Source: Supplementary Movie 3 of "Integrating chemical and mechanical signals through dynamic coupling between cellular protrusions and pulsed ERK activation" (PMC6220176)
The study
The authors film live cultured human and mouse cancer cell lines carrying fluorescent reporters, to examine how Ras, PI3K and actin activity at the cell membrane relate to changes in cell shape and to ERK signalling.

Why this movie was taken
It is part of the basic description of the reporters, in a human ovarian cancer cell (SKOV3) with no treatment mentioned for this movie. The same cell is shown in two panels. Top: PH-AKT-GFP, which binds the lipid PIP3 made by PI3K and so reports PI3K activity at the membrane. Bottom: LifeAct-RFP, a marker of F-actin. According to the legend the signals are normalized to a membrane marker, Lyn-CFP (not shown as its own panel). Imaging is by TIRF, which shows only the part of the cell close to the coverslip. Colours are false colours for intensity, apparently dark purple low to yellow high (no colour key is printed). One frame every 90 s; the printed clock runs from 00:00:00 to 02:00:00 (h:min:s). Scale bar 10 µm.

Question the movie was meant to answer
Where and when do the PI3K and F-actin signals change at the base of the cell, and how do they relate to each other and to movements of the cell edge?

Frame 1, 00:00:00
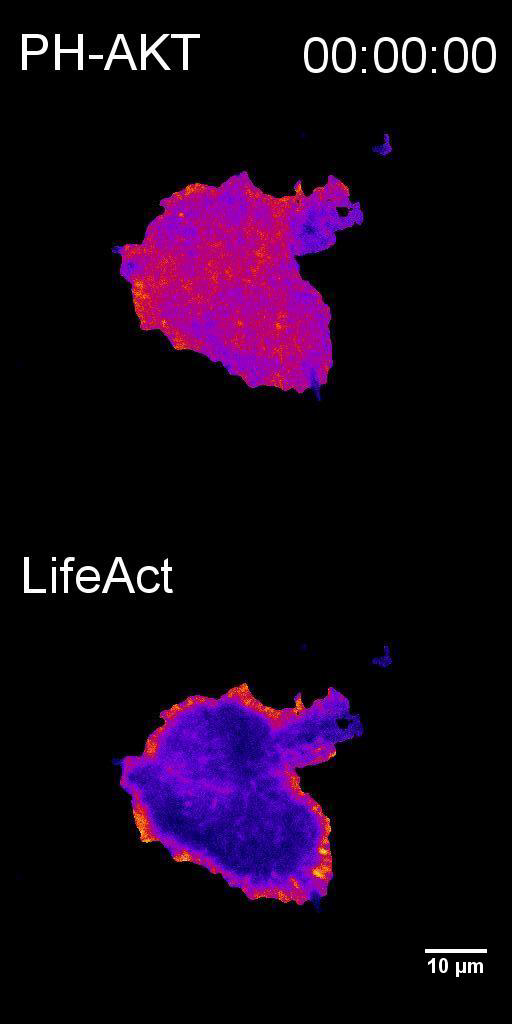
This SKOV3 ovarian cancer cell moves and reshapes itself by building actin at its margin while lipid signals mark its membrane. PI3K converts PIP2 to PIP3, PTEN and other phosphatases remove it, and PH-AKT shuttles from cytosol to membrane in proportion. In other migrating cells, PIP3 helps recruit Rac activators, Rac drives Arp2/3 branching that pushes the edge out, and actin can feed back on Ras and PI3K. The movie asks whether PI3K activity and F-actin rise together at the basal membrane, and whether the edge moves where they do.

At the start, the cell is spread and its F-actin is already organised: LifeAct is concentrated in a ragged rim a few micrometres wide around almost the whole perimeter, probably lamellipodia and small ruffles, with little over the central base. PI3K activity is far less polarised. PH-AKT covers the base at a moderate, mottled level, with modest enrichment along stretches of margin. Some of these coincide with strong LifeAct, but the actin-rich margin flanking the notch below the narrow lobe has no matching PIP3 peak, so the coupling is loose here. The lobe itself is low in PH-AKT and may be a retracting or weakly active extension; one frame cannot show which edges are advancing.

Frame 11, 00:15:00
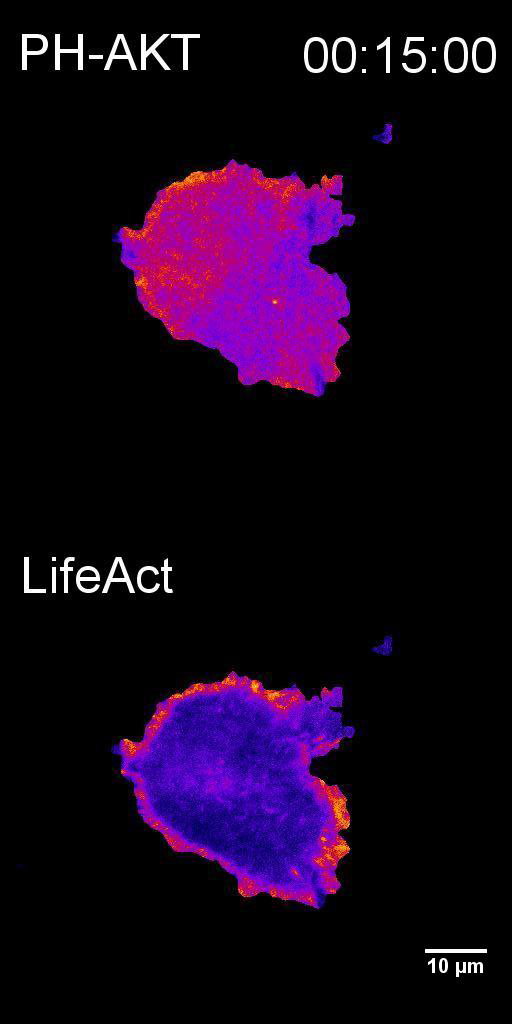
The cell is pushing out new actin-rich membrane just below the notch while it withdraws the narrow lobe above it. Over 15 minutes that margin advances about 3 µm in scalloped tongues, and its LifeAct rim widens and brightens, as expected if branched actin is driving lamellipodia there. Small actin-rich foci behind the tongues hold roughly their place as the edge moves past, and could be filaments anchored at adhesions.

PI3K activity does not mark this protrusion: PH-AKT stays moderate there. Its clearest enrichment builds by 3 minutes along the opposite upper flank and persists, flickering, beside a thin actin rim. That flank gains little ground once the field's upward drift, shared by the detached fragment, is allowed for. PIP3 and F-actin therefore overlap in places, but local PIP3 enrichment does not predict where the edge moves.

The lobe's tip frays and shortens, low in both signals, which supports the earlier guess of retraction; remaining actin strands along its lower side may be tensioned.

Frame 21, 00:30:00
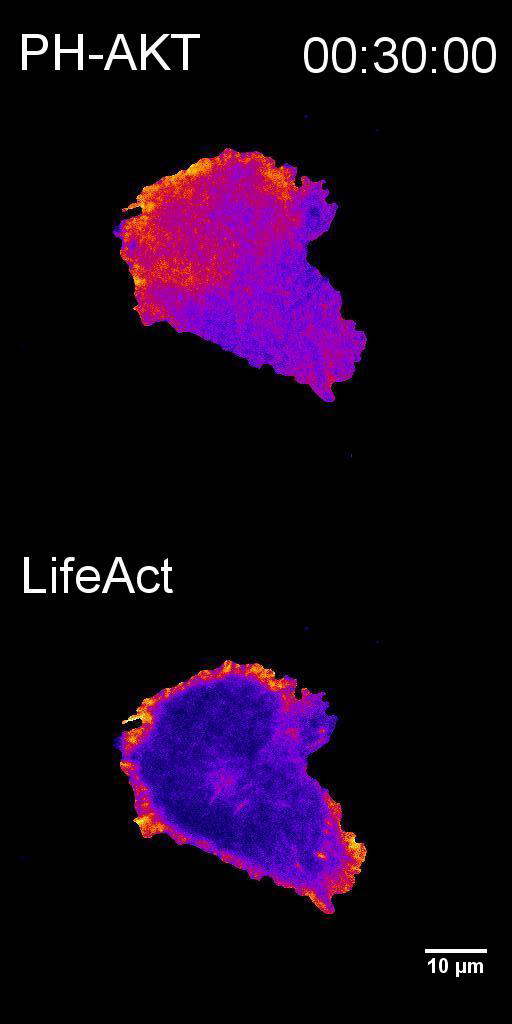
The cell is stretching between two actin-building ends while its PI3K activity polarises toward one of them. Patches of PH-AKT wander over the base and margin opposite the notch until about 22 minutes, then settle by 25 minutes along the upper flank, where LifeAct brightens in pointed tongues and the edge gains roughly 1 µm after allowing for drift. Here PIP3, F-actin and advance do coincide, which softens the earlier view that PIP3 enrichment says little about edge movement.

The far corner below the notch advances about 3 µm on a strong LifeAct rim. PH-AKT there rises in a short pulse that peaks at 24–26 minutes and has gone by 29, while LifeAct is brightest at 30. Actin growth at that end therefore outlasts the visible PIP3, and probably needs it only briefly or draws on other inputs.

The margin nearest the notch now draws back, and the lower flank withdraws and straightens between two actin-rich corners, probably pulled taut between adhesions. The lobe sheds bits of its tip and shortens further, while actin streaks at its base suggest contraction. A faint star of actin flares mid-base at 28–30 minutes without a PIP3 patch; its role is unclear.

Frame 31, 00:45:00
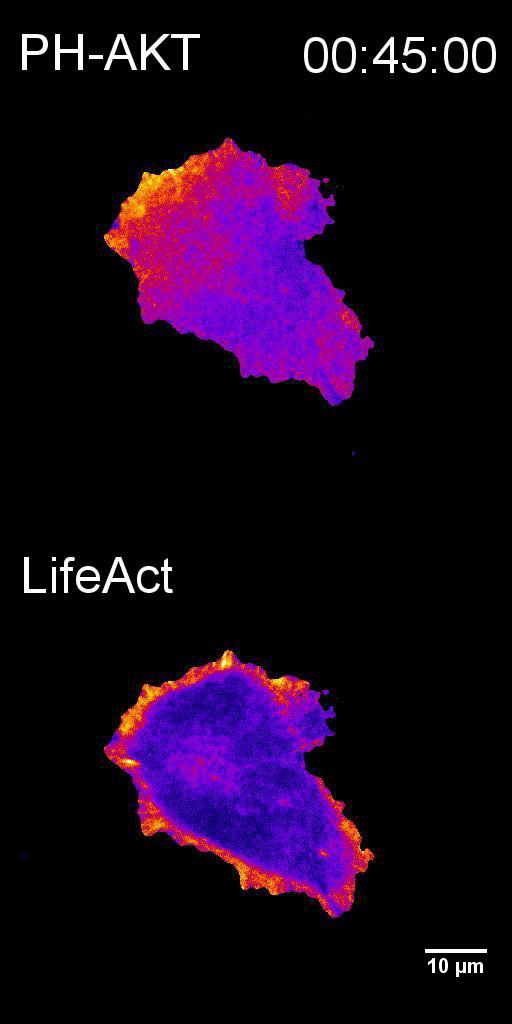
The cell has concentrated its PI3K activity at one end, and this end is now advancing. PH-AKT retreats from the rest of the base and holds along the upper flank opposite the notch, where LifeAct-rich tongues carry the edge out about 2–3 µm into a pointed corner. A short actin streak there stays put as the margin passes it, suggesting filaments anchored at an adhesion. Such lasting overlap would fit mutual reinforcement between PI3K and actin, though it does not show which leads.

The far corner has a second, brief PI3K pulse: PH-AKT rises at 36–39 minutes and fades by 42, and the corner pushes out up to 2 µm, mostly during the pulse, although its actin rim dims slightly. PIP3 can thus accompany advance there too, only transiently.

Elsewhere the coupling is looser. The apex builds strong actin tongues from 33 to 37 minutes that shrink to one spike, while PH-AKT there fades. By 45 minutes the lower flank, previously straightened, pushes out a LifeAct-rich tongue with little PIP3, so that tension was not lasting. The actin star mid-base comes and goes, spreading widest at 45 minutes. The lobe barely shortens now, and actin and PIP3 rise modestly at its upper shoulder.

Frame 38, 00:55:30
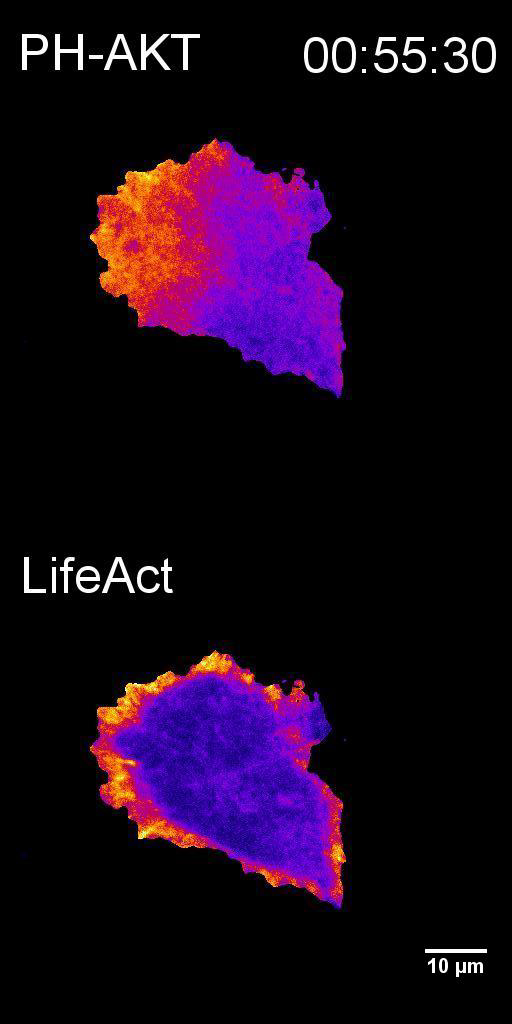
The cell is becoming a front and a rear. Opposite the notch, PI3K activity spreads from the upper margin across the whole end: PH-AKT over the base there climbs mainly between 48 and 51 minutes, just as tongues push out on both sides of the point. They gain about 4–5 µm and turn it into a broad front. LifeAct brightens and widens along this margin but stays low further in, although PH-AKT reaches some 15 µm inward. PIP3 therefore marks a whole domain, while actin assembly also needs something found near the edge. The PIP3 spread and the broadening start within a frame or two of each other, with actin already present, so neither can be named the trigger.

The far corner reverses its earlier advance. Its LifeAct-rich bulge collapses about 3–5 µm, mostly between 46 and 51 minutes, as its actin rim dims. PH-AKT there holds steady until 51 minutes and falls only afterwards, so loss of PIP3 probably did not start the collapse. A straight side and sharp tip remain, probably contracting against an adhesion. LifeAct then recovers along this side without PIP3 or advance, so rim actin alone does not mean protrusion.

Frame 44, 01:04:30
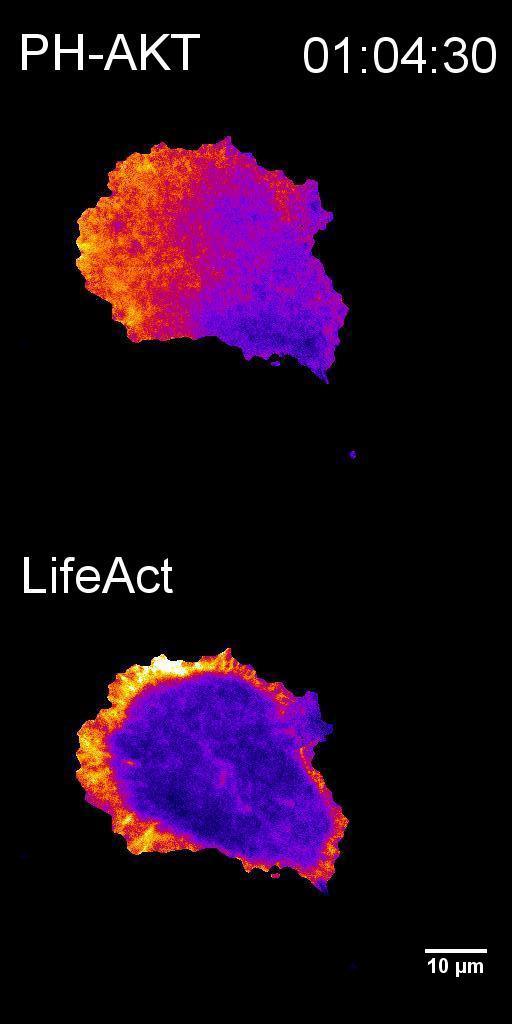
The cell has strengthened its new polarity, with one PIP3-rich front and a withdrawing rear corner. Opposite the notch, PH-AKT stays high across the base while the front gains another 2–3 µm and rounds into a smooth fan behind a wide LifeAct rim. The front adds basal area faster than before, about 13 against 9 µm² per minute, so protrusion keeps pace with the enlarged PIP3 domain. Along the upper margin LifeAct rises to its strongest yet, and this peak shifts toward the apex without a matching PH-AKT peak. PIP3 seems to permit actin assembly broadly, with local factors probably tuning it. The actin streak still holds its place as the edge moves on, supporting an adhesion anchor, but it begins to dim after 60 minutes.

The far corner thins to a LifeAct-poor tail by 61 minutes, then recoils, ending about 3 µm back, as an adhesion giving way might allow. PH-AKT falls there, yet an actin rim persists.

The mid-base actin star returns, is drawn into a radiating streak near 63 minutes and dims again without a PIP3 counterpart; its role is unclear.

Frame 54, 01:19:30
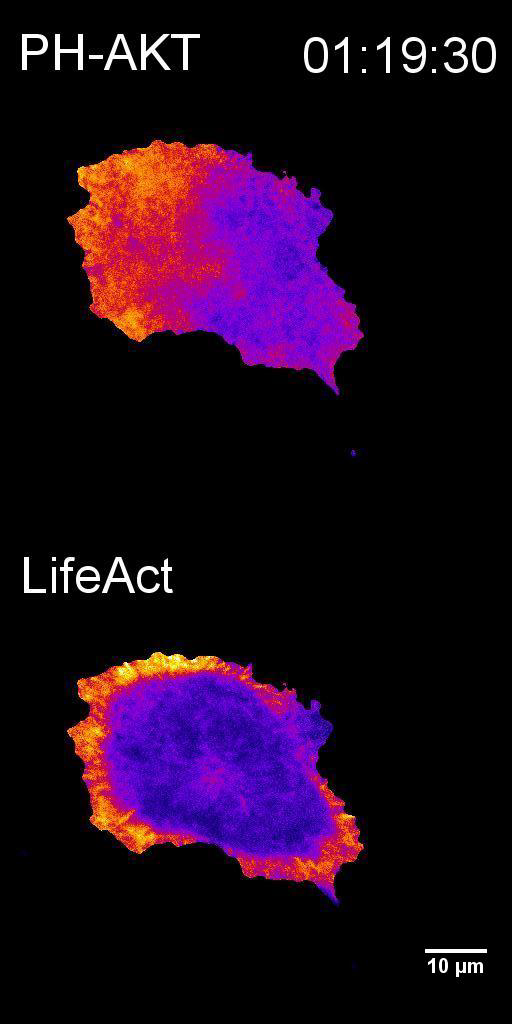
The cell is again being pulled between two protruding ends, which weakens the simple front–rear picture. At the front, protrusion becomes uneven: the upper shoulder pushes out about 4–5 µm, mostly by 72 minutes, on LifeAct-rich tongues where PH-AKT is strong, while the middle of the front stalls or slips back slightly despite plentiful PIP3 and actin. The actin streak behind it keeps dimming and is gone by about 77 minutes, perhaps as its adhesion disassembles.

The far corner restarts. LifeAct starts to brighten on the side facing the notch at 66 minutes and flares into a spike at 67–72 minutes as that side moves out, gaining about 3 µm overall. PH-AKT rises modestly beside the spike at 67–71 minutes, dips, then rises further across the corner at 75–76 minutes before easing. The two signals thus climb almost together, actin perhaps a frame ahead, with the stronger and wider PIP3 rise coming later; feedback from actin to PI3K would fit, but so would a shared upstream cue. The lower flank bows inward between the ends, probably under tension.

The tail's tip looks cut off at 67–72 minutes but rejoins the cell, so its adhesion had not fully released. The mid-base actin star recurs, still without a clear PIP3 counterpart.

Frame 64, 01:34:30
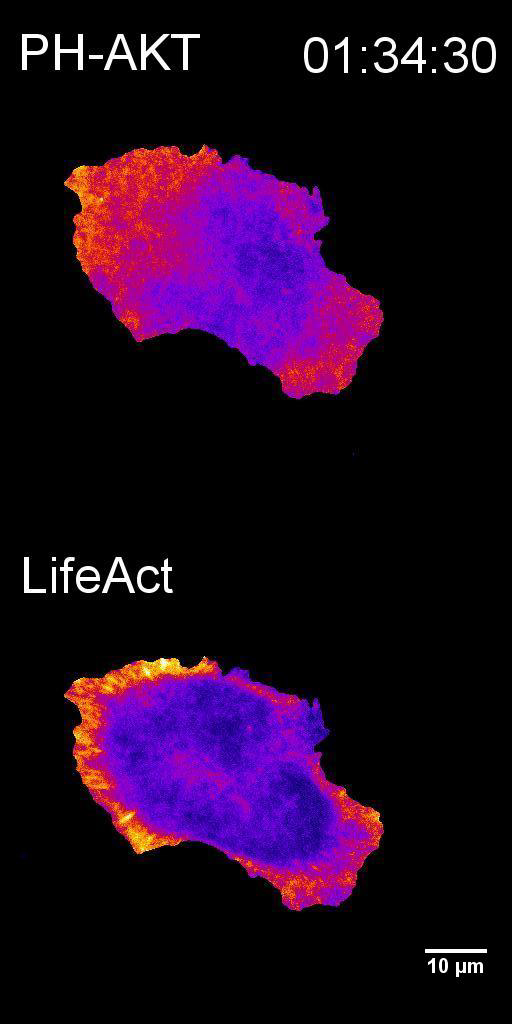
The cell is shifting PI3K activity and growth toward its far corner, becoming two-ended. PH-AKT rises there by 87 minutes and, after a slight dip, is strongest at 93–94; meanwhile the pointed corner fills out into a blunt fan, gaining about 3–5 µm on its sides and absorbing the tail. LifeAct, which had flared into a spike when this corner restarted, now spreads across the fan and turns patchy, weakest at the tip, as PIP3 builds. Initiation and maintenance may therefore rely on different balances of the two.

At the old front, PH-AKT drops over the base and shrinks toward the upper shoulder, which still gains about 2 µm. The lower front draws back 2–3 µm and straightens, with LifeAct streaks at its corner, probably anchored and tensioned. The ends may compete for PI3K activity, or merely for reporter.

Upper-margin LifeAct flares at 90 minutes without a matching PIP3 flare, then eases; the apical tongues beside it collapse by 94. The central actin star recurs and spreads into patches where PH-AKT is low, further evidence of PIP3-independent assembly.

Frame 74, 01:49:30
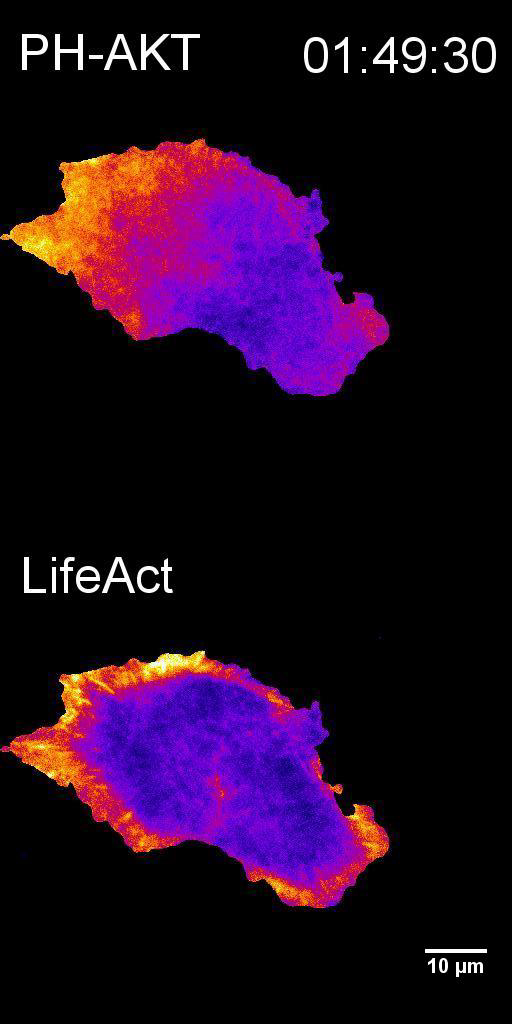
The cell swings its PI3K activity back to the old front and launches its largest protrusion yet, so the shift toward the far corner noted before was transient. From about 99 minutes a pointed tongue emerges from the middle of the front, which had stalled earlier, and extends roughly 11–12 µm at about 1 µm/min. It grows inside a domain already rich in PIP3, and PH-AKT then climbs to its strongest there by 109 minutes. LifeAct fills the tongue but remains strongest along the upper margin. PIP3 thus marks a permissive region, and some local cue probably chose the site; growth may in turn reinforce PI3K.

PH-AKT meanwhile drains from the far corner, fitting competition between ends or for reporter. Its LifeAct rim persists and brightens in places, with little net advance, while the notch beside it deepens.

An actin streak at the lower front corner stays fixed, supporting anchorage. The central star condenses, then stretches toward the lower flank, still without PIP3 enrichment.

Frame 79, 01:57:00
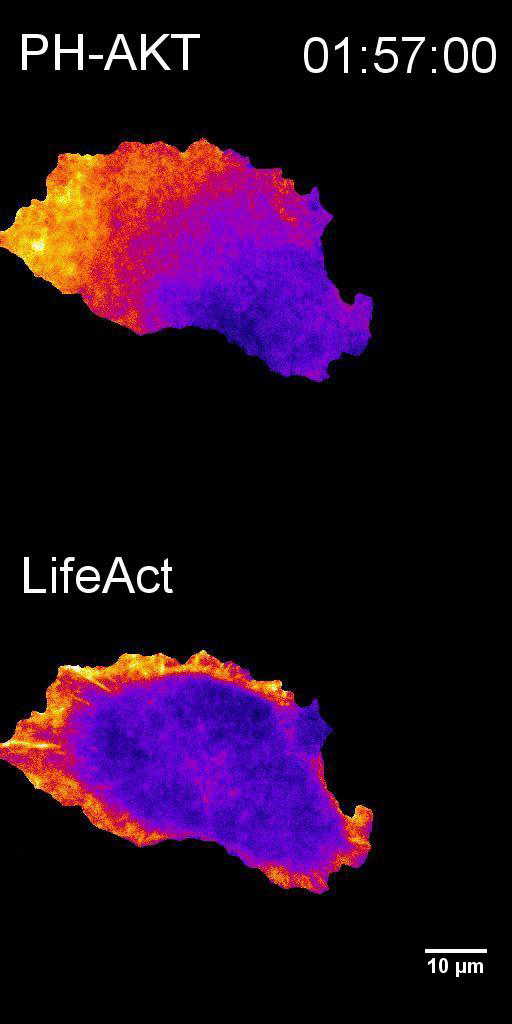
The cell consolidates its single PIP3-rich front by broadening the new tongue, while the far corner withdraws. The concave side between the tongue and the upper shoulder fills in by about 3–4 µm, its LifeAct bright at 111–114 minutes, and the lower side also widens. Strong PH-AKT spreads across this broadened end, consistent with PI3K and actin sustaining a shared protrusive domain. The tip leaves the field, so its speed is unknown. A LifeAct streak along the tongue's axis brightens and lengthens while roughly holding its place, probably a bundle anchored at an adhesion.

PH-AKT keeps draining from the far corner, which pulls back 2–3 µm. Its LifeAct rim persists, probably contractile or in balance with retraction.

Along the upper margin near the old lobe, PH-AKT and LifeAct climb together from about 112 minutes, and by 117 minutes LifeAct-rich tongues push out there. Both signals are therefore raised before the tongues emerge, but neither is clearly first. The central star becomes more diffuse, again without PIP3 enrichment.

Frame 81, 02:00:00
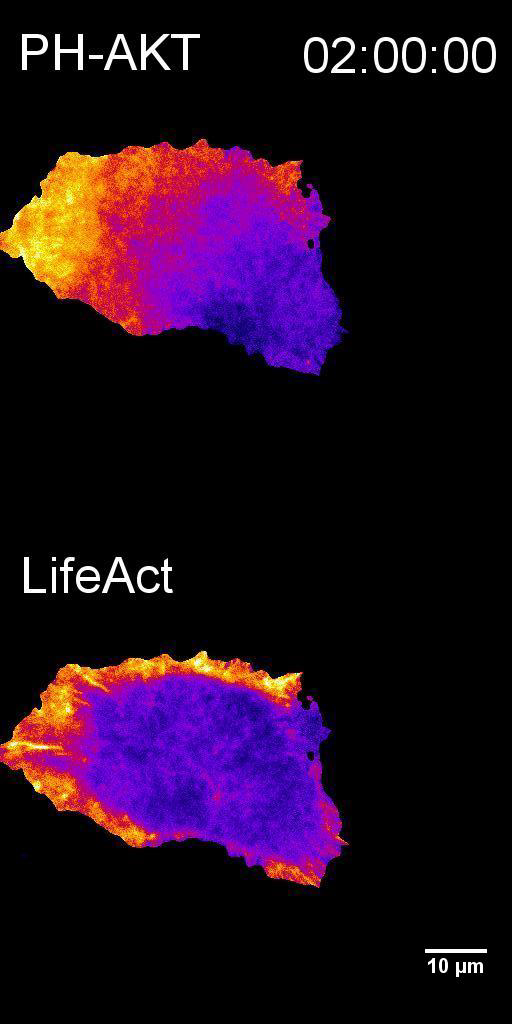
The cell finishes the movie with its polarity sharpened, PIP3 held at the broad front while the rear collapses. PH-AKT brightens further across the front as the far corner, low in PIP3, recoils about 4–5 µm in 3 minutes on its side facing the notch. It briefly leaves a small membrane remnant, then only a spike. LifeAct dims along this side, so its persistent rim finally gives way. The lower tip hardly moves and keeps its actin, probably still anchored by adhesions.

At the upper margin near the old lobe, LifeAct-rich tongues gain another 2–3 µm, while PH-AKT stays raised there; 90-second sampling cannot show which leads. The neighbouring lobe stays low in both, and gaps open at its edge, where membrane is probably lifting or retracting from the coverslip. The central star fades.

Over two hours, sustained PIP3 and actin together often accompany protrusion, but neither alone predicts edge movement.

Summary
This SKOV3 cell reshapes itself through actin assembly at its margin, while PI3K makes PIP3 over wider areas of its base. PI3K and actin probably reinforce each other where both persist. At 00:00 PH-AKT is nearly even and mottled, whereas LifeAct already forms a rim. PI3K activity settles on the upper flank opposite the notch by 00:25, then spreads across that whole end from 00:48 to 00:51 as it broadens, reaching a fan by 01:04:30. The opposite far corner advances with two short PH-AKT pulses (about 00:25 and 00:38), then collapses by about 00:51, before its PH-AKT falls. It regrows from about 01:07, LifeAct and PH-AKT climbing almost together, and PI3K activity shifts toward it by 01:34:30. The cell then swings back: from about 01:39 a tongue extends 11–12 µm from the old front, within PIP3-rich membrane. By 02:00 this front holds the strongest PH-AKT, and the PIP3-poor far corner has recoiled. Growth thus alternates between ends before one dominates.

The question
The movie answers partly. Where and when are clear: PIP3 changes from nearly uniform (00:00) to a flank (00:45), then to a broad domain at one end (01:04:30, 01:49:30, 02:00), while LifeAct stays mainly in a marginal rim. Both signals are high at the lasting front, where the largest protrusion forms. The coupling is loose elsewhere: at the far corner LifeAct outlasted a brief PIP3 pulse (by 00:30), and actin rims persisted where the edge stalled or withdrew (00:55:30, 01:49:30). Which signal leads is unresolved. Along the margin the two change together within one 90 s frame, although dividing both by the same membrane signal could help align them, and both tend to be highest about 2–4 minutes after the edge moves fastest. That would fit PIP3 and actin building up in new protrusions more than announcing them, but the correlations are modest and come from one untreated cell. Actin is not strictly required for PI3K activity: in Supplementary Movie 6 PH-AKT patches still come and go in this cell after latrunculin A.

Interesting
First, PIP3 reaches 15 µm or more inward at the front while strong LifeAct stays within a few micrometres of the edge (01:04:30), spreading further in only inside the new tongue (02:00). PIP3 may permit actin assembly, with edge-localised activators such as Rac or WAVE deciding where. In Dictyostelium basal waves, PIP3 likewise forms a broad band bordered by sharp actin bands, and PIP3 patches survive latrunculin while the Rac side falls silent (PMC6413885). The mismatch is clear, the cause a guess; imaging those activators alongside PIP3, or recruiting PI3K with light away from the edge, would test it.

Second, a star of actin recurs mid-base through most of the movie, clear by 00:28–00:30, stretched at 01:49:30 and faded by 02:00, without PIP3 enrichment. It could be an adhesion-linked or contractile node. I am confident it recurs but unsure of its identity; paxillin, cortactin or myosin II markers plus PI3K inhibition could distinguish these.

Third, PH-AKT shifts toward the far corner by 01:34:30, then drains as the old front recovers. The ends may compete for PI3K activators, or only for reporter. The full alternation is clear but happened once; varying reporter expression and activating PI3K locally at one end would separate these.

